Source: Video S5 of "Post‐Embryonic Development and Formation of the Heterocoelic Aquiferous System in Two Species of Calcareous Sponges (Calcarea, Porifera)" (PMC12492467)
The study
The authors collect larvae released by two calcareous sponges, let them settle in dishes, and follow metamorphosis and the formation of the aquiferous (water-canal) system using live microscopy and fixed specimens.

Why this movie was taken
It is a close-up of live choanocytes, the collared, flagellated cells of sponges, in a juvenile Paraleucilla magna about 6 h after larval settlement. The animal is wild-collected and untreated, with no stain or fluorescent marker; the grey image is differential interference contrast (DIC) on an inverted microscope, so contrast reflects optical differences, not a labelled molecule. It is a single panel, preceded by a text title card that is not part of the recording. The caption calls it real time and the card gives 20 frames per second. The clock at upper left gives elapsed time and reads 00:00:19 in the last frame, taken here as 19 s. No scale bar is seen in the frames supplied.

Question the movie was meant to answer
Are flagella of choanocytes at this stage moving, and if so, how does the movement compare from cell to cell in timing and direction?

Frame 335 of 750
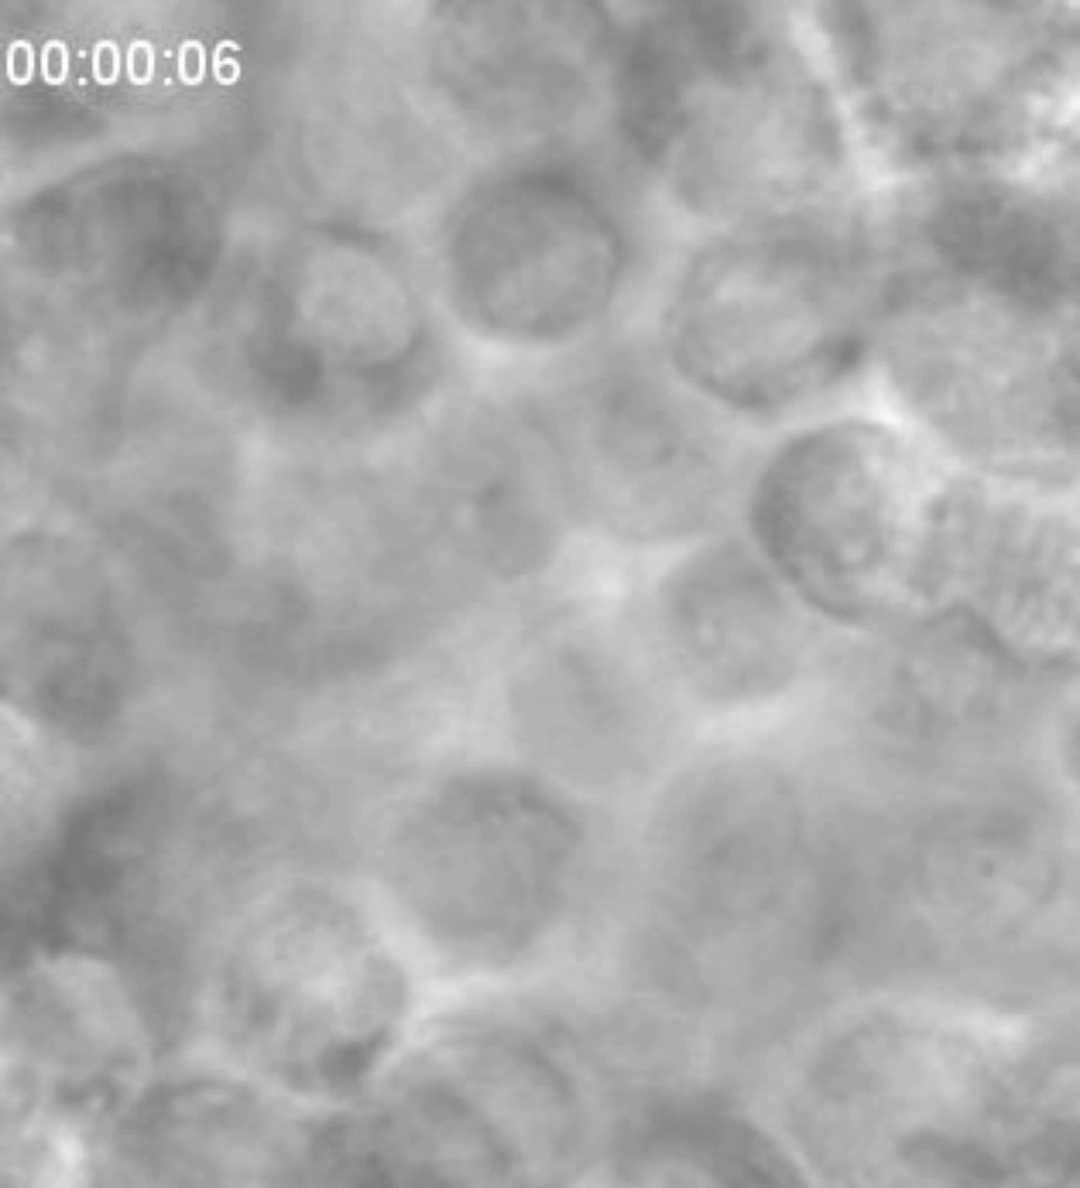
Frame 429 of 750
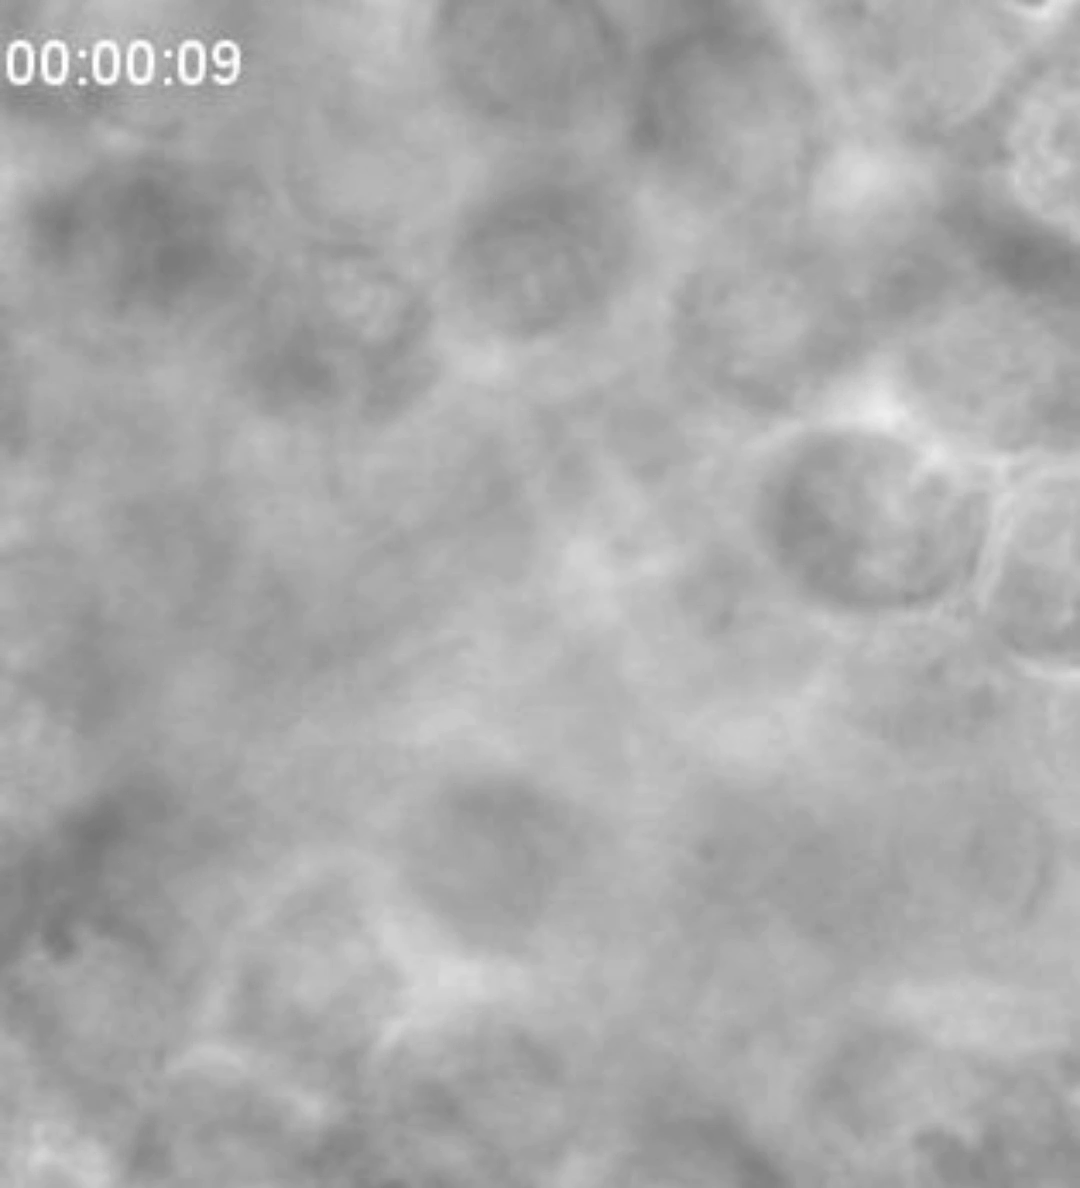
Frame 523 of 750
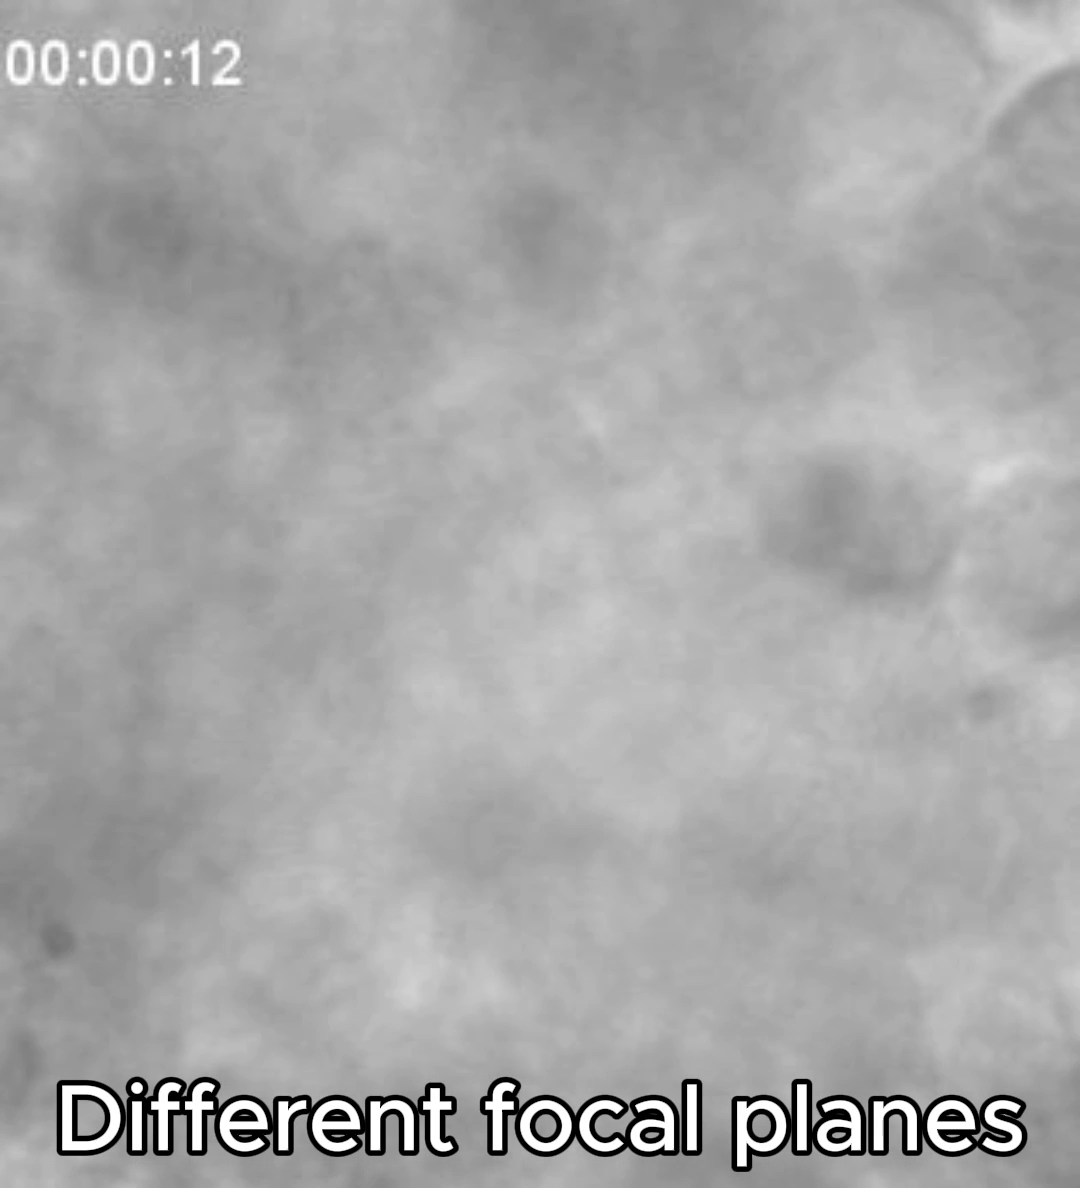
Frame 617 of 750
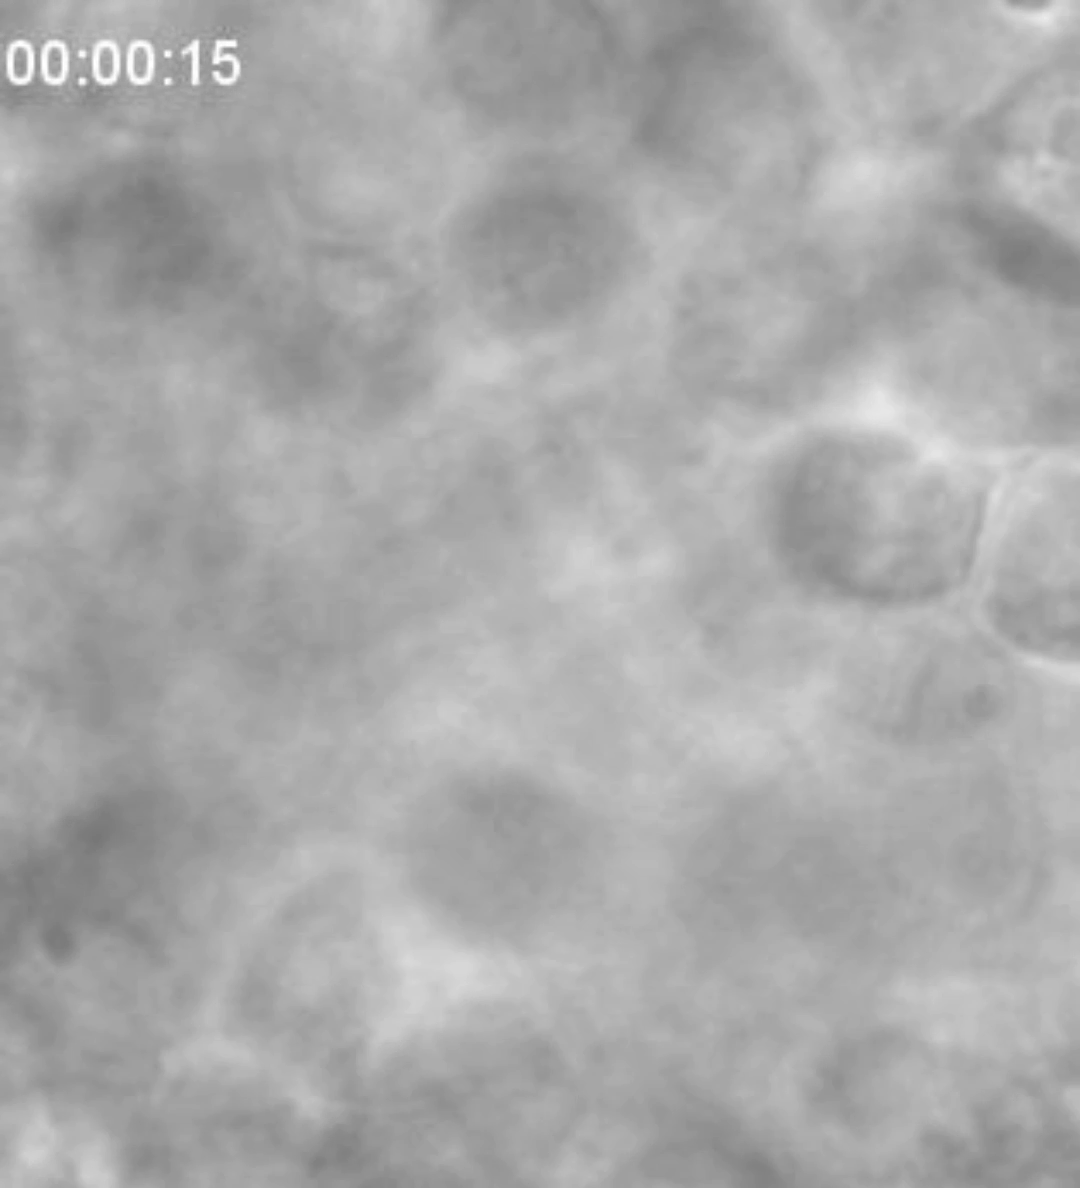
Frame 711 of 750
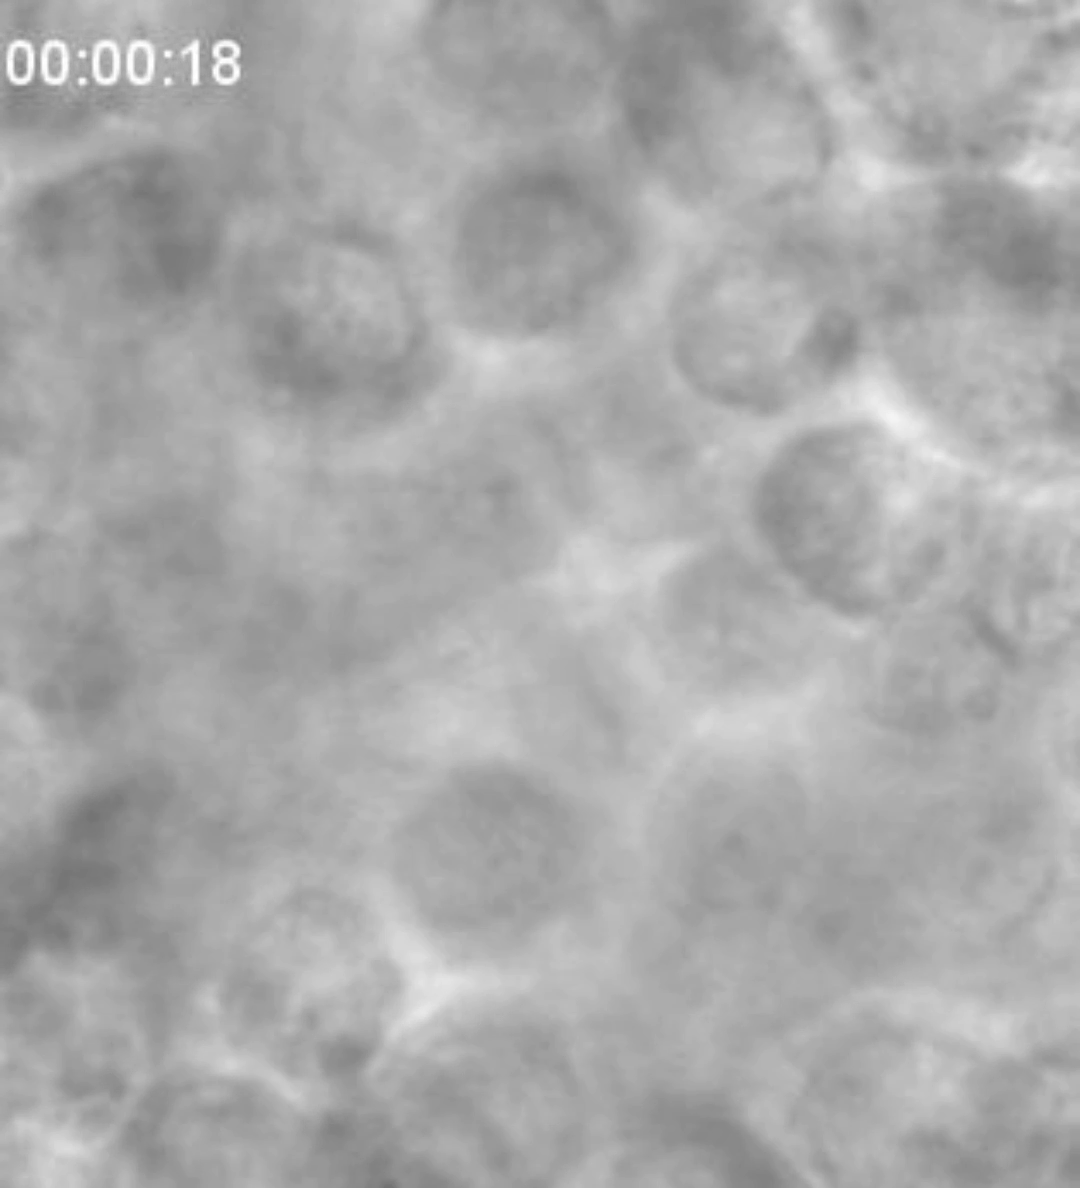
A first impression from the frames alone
The roughly five-fold spread in apparent tempo could hide a much narrower range of true beat frequencies. Frame by frame, the notes read apparent rates of about 1.5, 2, 3-4, 4-5 and at least 7 repeats per second. The card gives 20 frames per second, so a beat slightly below or above 20 Hz would appear as a slow flicker. If every cell folds around 20 Hz, the lower-branch true rates would be near 18.5, 18, 16-17, 15-16 and 13 Hz, a modest spread within the demosponge range of 11-26 Hz already cited in the notes. In that case the 'slow' cells would be the fast ones, and bends that seem to slide one way could be travelling the other way. About 600 file frames also span about 19-20 s on the clock. That suggests playback near 30 frames per second with repeated frames, which further limits rate reading. Lack of synchrony survives this reading; the rank order and the wave direction do not.

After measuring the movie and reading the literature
Slow sponge flagella may be a camera illusion
In one film of a newly settled sponge, ten beating streaks (nine or ten flagella) flicker at rates from about 1.3 to 7.4 per second, but at 20 pictures per second these rates cannot be told from much faster beats, so which cell is really faster is unknown; whether any cell does beat faster than it looks was not shown.

The test that would settle this, faster filming or a second frame rate, cannot be run on this file. What follows establishes an ambiguity, not that the illusion happened.

Choanocyte flagella drive a sponge's water current, so beat rate matters. In one film of a six-hour juvenile the cells seem to differ greatly in tempo. Could filming at 20 frames per second cause that?

The tempos are seen. Ten streaks, nine or ten flagella, kept their own apparent rate, 1.2 to 7.4 per second; in 49 of 50 streak-windows a free search returned near that rate. My shuffle control is weak, since 7 of 10 background windows also pass it, so recurrence is the real evidence. In 35 of 45 pairs the rates differ beyond resolution in all windows, so those pairs are not locked one-to-one under any folding; the other ten pairs are unresolved. I find the four-sided cell the fastest in apparent rate, unlike the note.

The timing suspicion is right in outline. The clock advances every 30 file frames, and phase steps repeat in threes with one long step, as if 20 frames per second were stretched to 30. This is inferred; a uniform grid fits about as well spectrally. The clock is no independent time base.

On a 20-per-second grid, f, 20-f and 20+f give identical samples. A 4.7-fold spread becomes 1.45-fold or 1.27-fold if all cells share one branch, but about two-fold if mixed. Rank order and bend direction are therefore unreadable.

Attempts to break the tie were mixed. Scatter across windows rises with apparent rate (rho 0.77, p 0.009, and without the doubtful pair 0.76, p 0.03), which is against folding. Early-to-late shifts are of similar absolute size, which leans to folding, but not significantly, and the reverse without the fastest cell. Bends in several streaks move consistently one way, yet base and tip could not be told apart. Timing residuals lacked the predicted sign pattern. Exposure is unknown. None of three other movies can test it.

The paper states steady, unsynchronised, unoriented beating and gives no beat rate in the passages found. Figures 1 to 4 were opened; panel 2l appears to be this very field, as a still. Nearest known is PMC9178357: slow filming under-reports ciliary beat. Nothing biologically new remains.

Verdict: rates confirmed, ambiguity demonstrated, folding about 60% likely and resting mainly on beat rates of 11 and 26 per second in two other sponges. That every cell sits on the lower branch is not supported.

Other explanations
1. Direct slow beats of newly differentiated flagella, about 30%. For: scatter rises with rate; smooth frame-to-frame motion; the paper says the cells have just become active. Against: below the means of two other sponges; nearly five-fold spread in one field. Blur cannot decide: exposure is not stated, and at 10 ms 20-f keeps 94-97% of contrast.
2. All lower branch, 12.7-18.6 Hz, about 12% (inside the folded 60%). No direct support.
3. All upper branch, 21-27 Hz, about 13% (inside the 60%). Narrower still (1.27-fold); not weighed in the note.
4. Mixed branches, about 35% (inside the 60%). Then the true spread could be about two-fold, not narrow.
5. The 20 fps label is not the capture rate, or the file grid is other than inferred, about 10%. The clock only counts 30 file frames per second, and the 15 Hz grid ties; the folding would then sit at another rate.
6. Noise, drift or codec rhythm: not excluded by shuffles alone (7 of 10 background windows pass), but unlikely for the ten streaks because their rates and places recur.

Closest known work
Nearest: PMC9178357 (opened at passages): mouse cilia filmed at over 600 fps then down-sampled; 30 fps films under-report beat rate, 3-4 times oversampling advised. Same: low frame rate corrupts beat rate. What is left: applying it to this film, with rates, the inferred 20-into-30 frame cadence and the fold calculation. No new biology is left.
PMC11962469 (opened at passages): E. muelleri 26.1 +/- 8.9 Hz; 11.0 +/- 1.1 Hz for S. lacustris quoted from Mah et al. Same cell type; demosponges.
PMC7755389 (opened at passages): sponge-pump model at 30 Hz, with unsynchronised 30/60 Hz flagella; a simulation.
PMC7720908 (title and opening only): aliasing in microscopy of moving samples.
PMC12626907 (opening only): homoscleromorph epithelial cilia, not choanocytes.

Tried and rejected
Frame grid by spectral sharpness: 'round' and uniform nearly tie, uniform slightly ahead in five of six figures. Uneven decimation to break the fold: impossible, all samples lie on one 20 Hz grid. Shared timing jitter as a probe of true rate: common phase residual p 0.29, 0.004, 0.002 in three windows, without the sign pattern a lower branch predicts and confounded by elliptical phase distortion. Shuffle null: too lenient, background also passes. Scatter against rate: came out against folding. Bend direction: F/H bends move toward (540,580), asymmetry -0.48 to -0.71 in 4 of 4 windows; K positive in 4 of 4, A in 4 of 4 (0.24-0.58), G in 3 of 4, C negative in 4 of 4; D, J nearly standing, B and E change sign. No base could be placed: a bright node at (375,695) appears first at the deeper focus, F bends move away from it and H bends toward it, so the two halves disagree. Motion blur: exposure unknown. One contrast-stretched view saturated and was not used.

